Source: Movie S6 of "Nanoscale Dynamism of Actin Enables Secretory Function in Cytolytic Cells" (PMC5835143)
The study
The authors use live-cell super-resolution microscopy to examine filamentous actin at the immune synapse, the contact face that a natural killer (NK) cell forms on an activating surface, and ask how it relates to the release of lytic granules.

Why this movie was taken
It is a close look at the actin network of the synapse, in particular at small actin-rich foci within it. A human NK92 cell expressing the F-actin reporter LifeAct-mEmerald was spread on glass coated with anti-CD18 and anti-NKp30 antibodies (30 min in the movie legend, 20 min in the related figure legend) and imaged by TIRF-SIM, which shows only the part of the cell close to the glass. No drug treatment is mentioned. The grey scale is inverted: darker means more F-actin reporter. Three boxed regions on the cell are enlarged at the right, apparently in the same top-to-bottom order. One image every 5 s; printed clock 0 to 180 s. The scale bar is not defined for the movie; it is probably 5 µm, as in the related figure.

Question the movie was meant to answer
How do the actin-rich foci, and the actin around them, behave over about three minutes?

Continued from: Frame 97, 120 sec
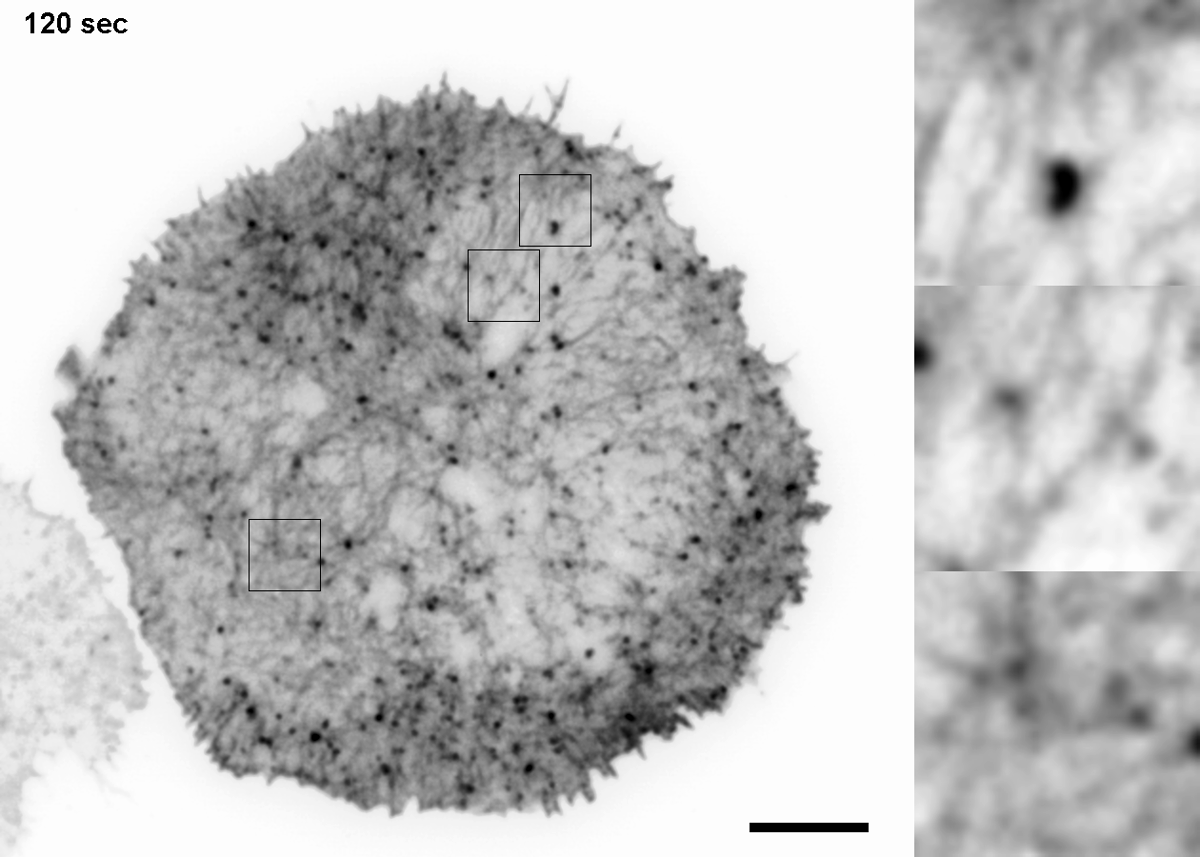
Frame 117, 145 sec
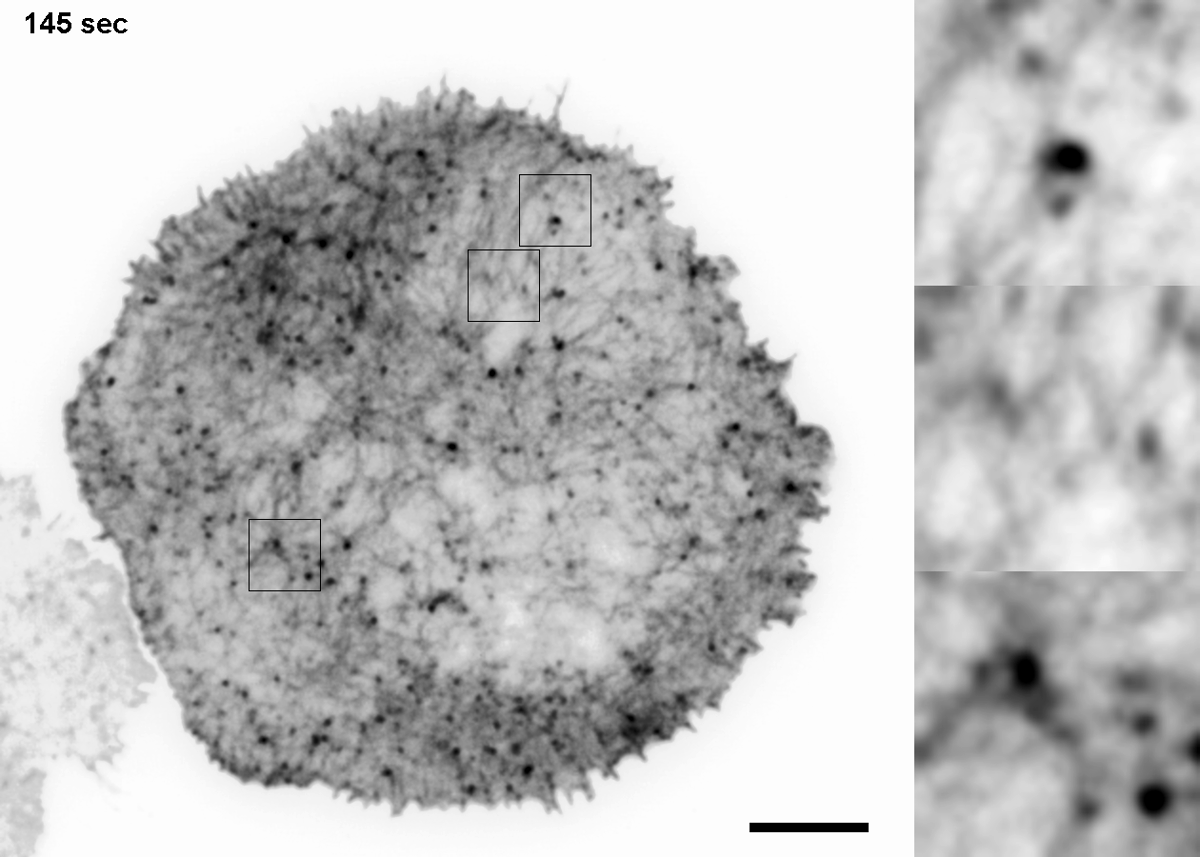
The synapse rebuilds foci where filaments already cross, showing that the mesh left behind by dismantled foci can host new ones. In the lowest enlargement, diffuse actin at a junction of strands thickens at 125 s, becomes a two-lobed focus by 130 s and is compact and intense by 145 s. Strands below it become distinct only at 140 to 145 s, after the core forms. This order favours Arp2/3 nucleation feeding actin outward, although strands present at the start could also have been recruited. A second focus assembles nearby from about 125 to 130 s without obvious strands at first; by 145 s one of the junction strands reaches toward it and a small focus beside it.

In the upper box, the persistent focus rounds up, grows a tail, then leaves a small satellite beside an intense core, suggesting uneven assembly or partial fission. The middle foci mostly disperse, though a small elongated one appears at 145 s. A large new focus builds near the cell centre and then stays in place.

The lower-right interior loses most of its foci and is widest open at 130 s before its actin-poor area starts to shrink again, while a clearing farther left hazes over and a curved actin structure forms nearby. The right margin pushes out a rounded lobe.

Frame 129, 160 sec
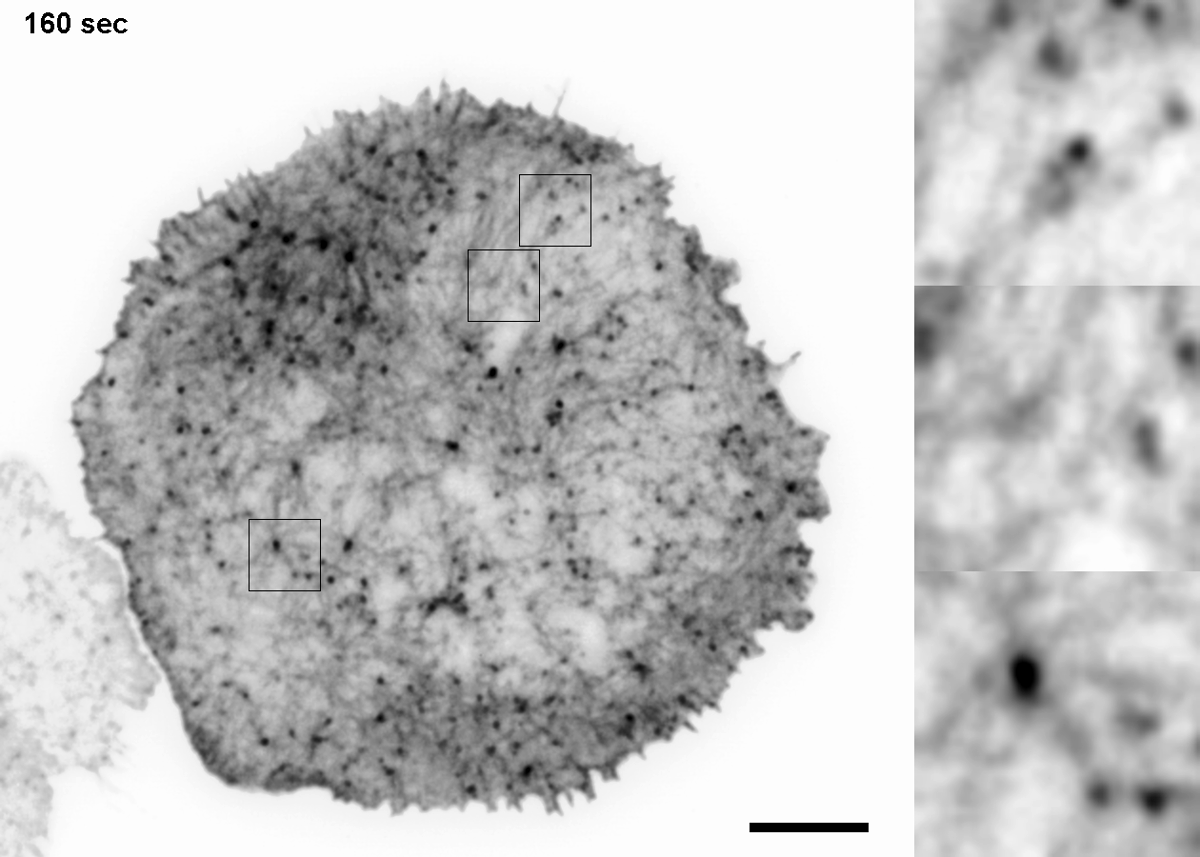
The junction focus in the lowest enlargement consolidates while one of its two filament links weakens and the other holds. Its side lobe fades by 150 s as the core elongates and gains actin. The strand on the outer side thins by 160 s, whereas the strand on the inner side still runs toward a small neighbouring focus. The core could be drawing in filaments, or it could be sustained by its own Arp2/3 nucleation while some of them depolymerise. At the far end of the surviving strand, the small focus gains actin by 160 s while the larger one beside it shrinks slightly, so the strand may couple neighbouring foci.

In the upper box, the intense core loses actin from 150 s while its satellite briefly gains some, then turns diffuse by 160 s. Uneven disassembly fits better than clean fission into two stable foci. Other foci there strengthen, and the small elongated middle focus lengthens, so loss remains local.

Actin and foci again encroach on the lower-right clearings, so any granule access there is short-lived. The left margin retracts slightly, and the right lobe loses its rounded front while a spike above it lengthens.

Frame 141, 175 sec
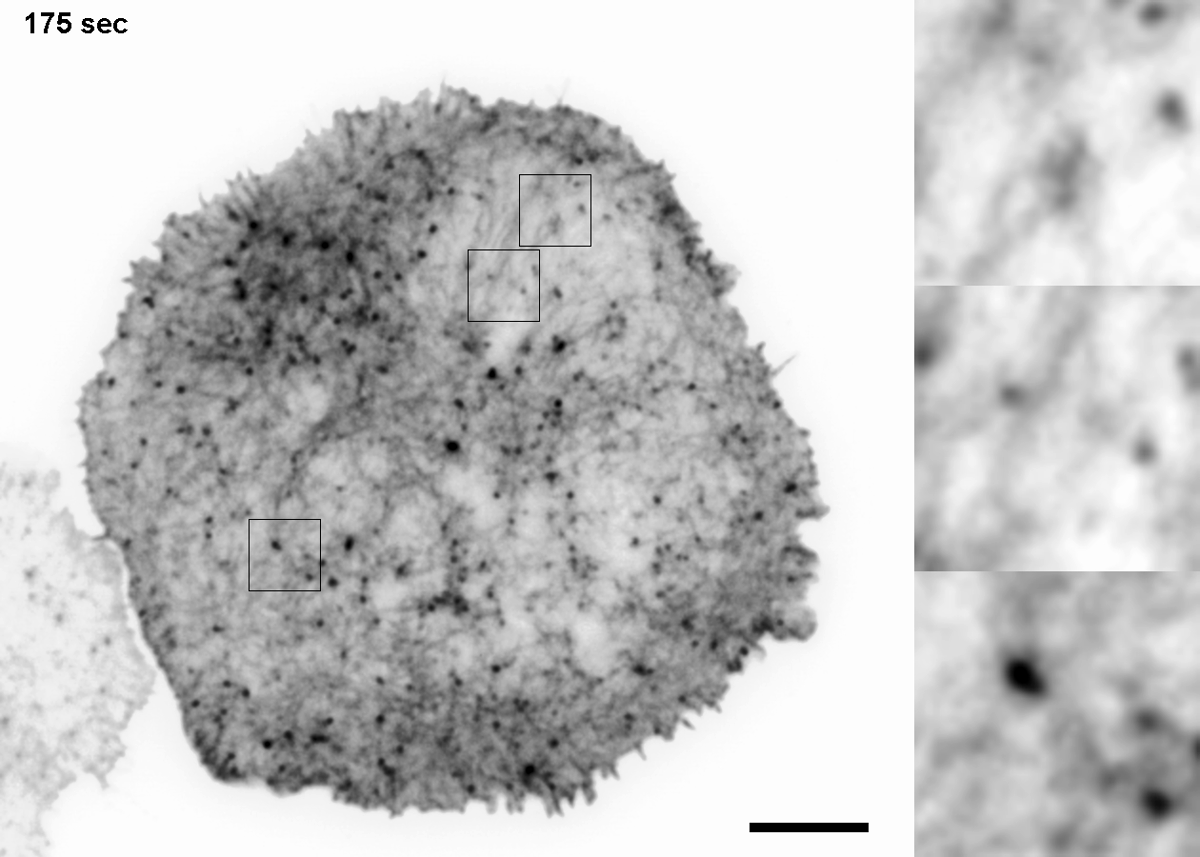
The synapse disassembles some foci while reshaping others that persist, and the long-lived junction focus loses its last clear filament link. In the lowest enlargement, this focus stays intense as its long axis tilts to line up with the strand that has joined it to the neighbouring foci. The strand is most distinct at 170 s, then blurs into diffuse actin by 175 s, leaving the focus in place, so the focus does not need that strand to survive. Filaments growing from the focus, or pulling on it by myosin or cortical flow, could both align it this way.

In the upper box, the core dims as its satellite briefly regains actin at 165 s, then both fade to a haze that still holds slight concentrations of actin, probably because severing and debranching outpace nucleation. In the middle box, the elongated focus shortens and weakens while a diffuse band contracts into a small new focus, suggesting that some foci form by gathering existing actin.

Elsewhere, a central focus enlarges and a curved bundle becomes clearer beside the left-hand clearings, so the interior is still remodelling. The left margin retracts further, and protrusions shorten along the upper-right edge.

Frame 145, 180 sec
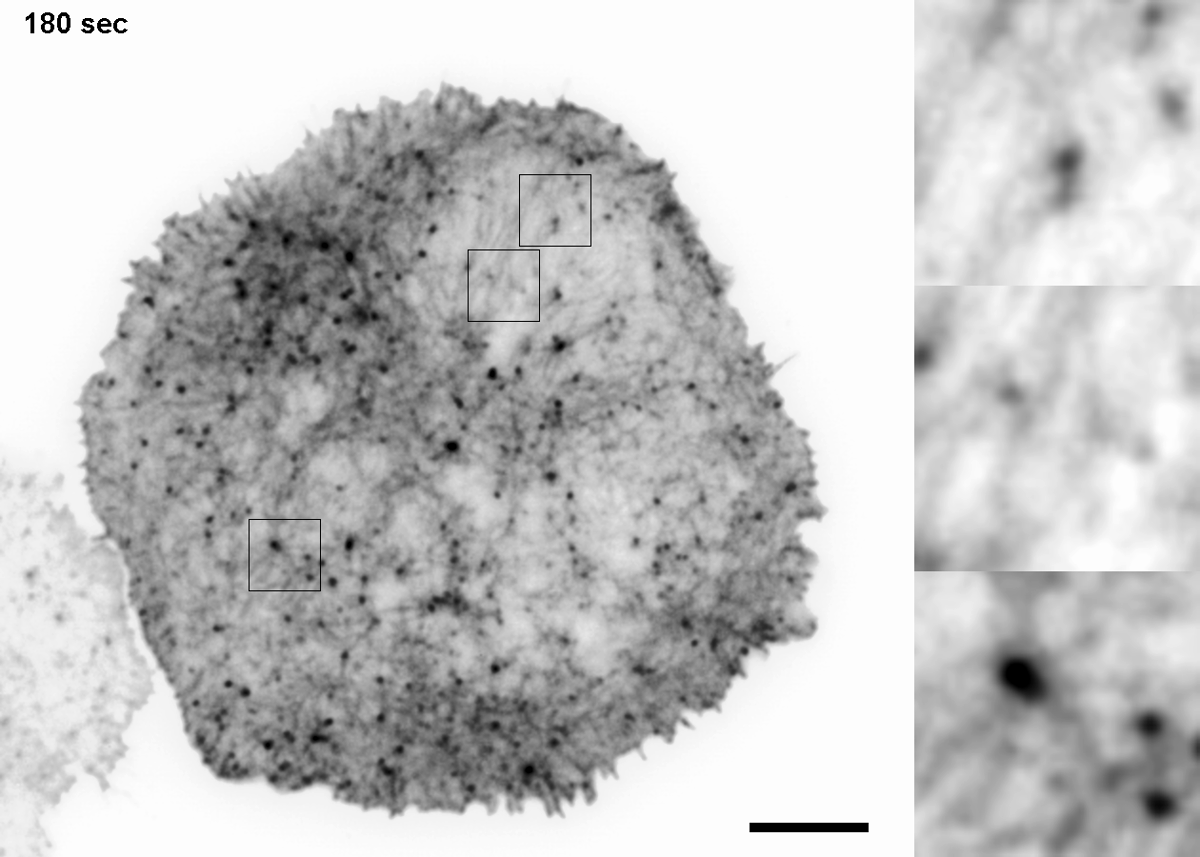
The synapse re-forms a focus at a site that had just lost its compact actin. In the upper box, the haze left by the core and its satellite condenses into a two-lobed focus within one 5 s interval, so that site is fluctuating. Residual nucleators could restart Arp2/3 assembly there, or the loose filaments could be gathered again.

In the lowest enlargement, the junction focus enlarges and gains a halo, with a strand above it and fainter ones below, again linking to the mesh. Its upper neighbour sharpens into a compact focus. Both middle foci weaken meanwhile, the right one almost to nothing, so control remains local.

Over three minutes, foci assemble, reshape, exchange filament-linked and compact forms, and disappear at different rates, some lasting throughout, while whole regions of the interior empty and refill and the synapse keeps its broad outline. This remodelling could open brief routes for granules, but the movie shows no granules or secretion.

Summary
The NK synapse combines a persistent contact shape with an actin cortex under continual reconstruction. Adhesion through CD18 and activation through NKp30 probably sustain this; in other NK work, Arp2/3 builds branched actin and myosin II tensions it. At 0 s, LifeAct shows a dense, protrusive rim around looser bundles, clearings and scattered foci. In the lowest enlargement, a focus assembles on a strand by 45 s, declines by 65 s, becomes an aster at 75–80 s, becomes a pair by 95 s and is lost by 115 s. Another assembles at a strand junction from 125 s and stays joined by a strand to neighbouring foci from 140 to 170 s. In the upper box, a focus appears at 75 s, fades from 150 s and re-forms at 180 s. Meanwhile, long interior bundles give way to a finer mesh with about twice as many detectable foci, though better focus could add to this count. The lower-right interior empties at about 40, 90 and 130 s and refills between. Long marginal fingers at 0–50 s are shorter by 95 s.

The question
Foci are dynamic but nearly stationary: they assemble, change shape, divide or gain neighbours, and disappear. Those seen in at least two images and lost before the end typically last about 20 s, while some, including one near the cell centre, last all 180 s. Trackable foci shift only about 0.1 µm (if the bar is 5 µm), with no appreciable inward flow. Surrounding filaments remodel with them; foci appear on strands (40–50 s), become aster-like hubs (75–80 s) and stay joined by strands (140–170 s). Some form without visible strands (75 s), and filaments can outlast them (115 s), so coupling is real but not obligatory. The movie does not show whether foci nucleate filaments or gather existing ones, because filament ends, Arp2/3 and myosin are unmarked, nor any effect on granule release. In a companion movie, the Arp2/3 inhibitor CK-666 lowers foci number in one cell, less clearly in its neighbour, and washout raises it in both, so many foci probably need Arp2/3. In HeLa cells, cortical asters depend on Arp2/3 and not on myosin [PMC5316839]. Brightness appears matched between images, so total F-actin change cannot be read.

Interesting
First, a focus forms twice at nearly the same site in the lowest enlargement: one lineage lasts from about 40 to 110 s and the next from 125 to 180 s. Residual nucleators, an adhesion or a membrane feature might mark it. Recurrence there is clear, its cause uncertain. Compare recurrence with randomised positions, co-image Arp2/3, WASP and β2 integrin, and inhibit Arp2/3.

Second, the lower-right interior opens and fills with a rhythm of about 50 s, and clearings left of centre change in near-opposite phase. Filling appears first in the upper-right interior and about 15 s later in the lower right, so assembly may travel as a wave through foci that do not move. The alternation is fairly clear over three cycles, the travel less certain. Mast cells have travelling cortical waves of Arp2/3, formins and active Cdc42 [PMC11378572]. Membrane approaching the glass could mimic this; co-image a membrane dye and a Cdc42 reporter over longer times. Separately, actin builds up in the upper-left interior by 145–180 s; the dense lower-right patch fluctuates, recovering near 125 s before weakening again.

Third, the margin facing the approaching neighbour is smooth and spike-poor at 95–180 s. The neighbour could locally suppress protrusion, but the free lower margin also loses most of its fingers, so I have low confidence. Compare many isolated and touching cells, imaging Rac activity.

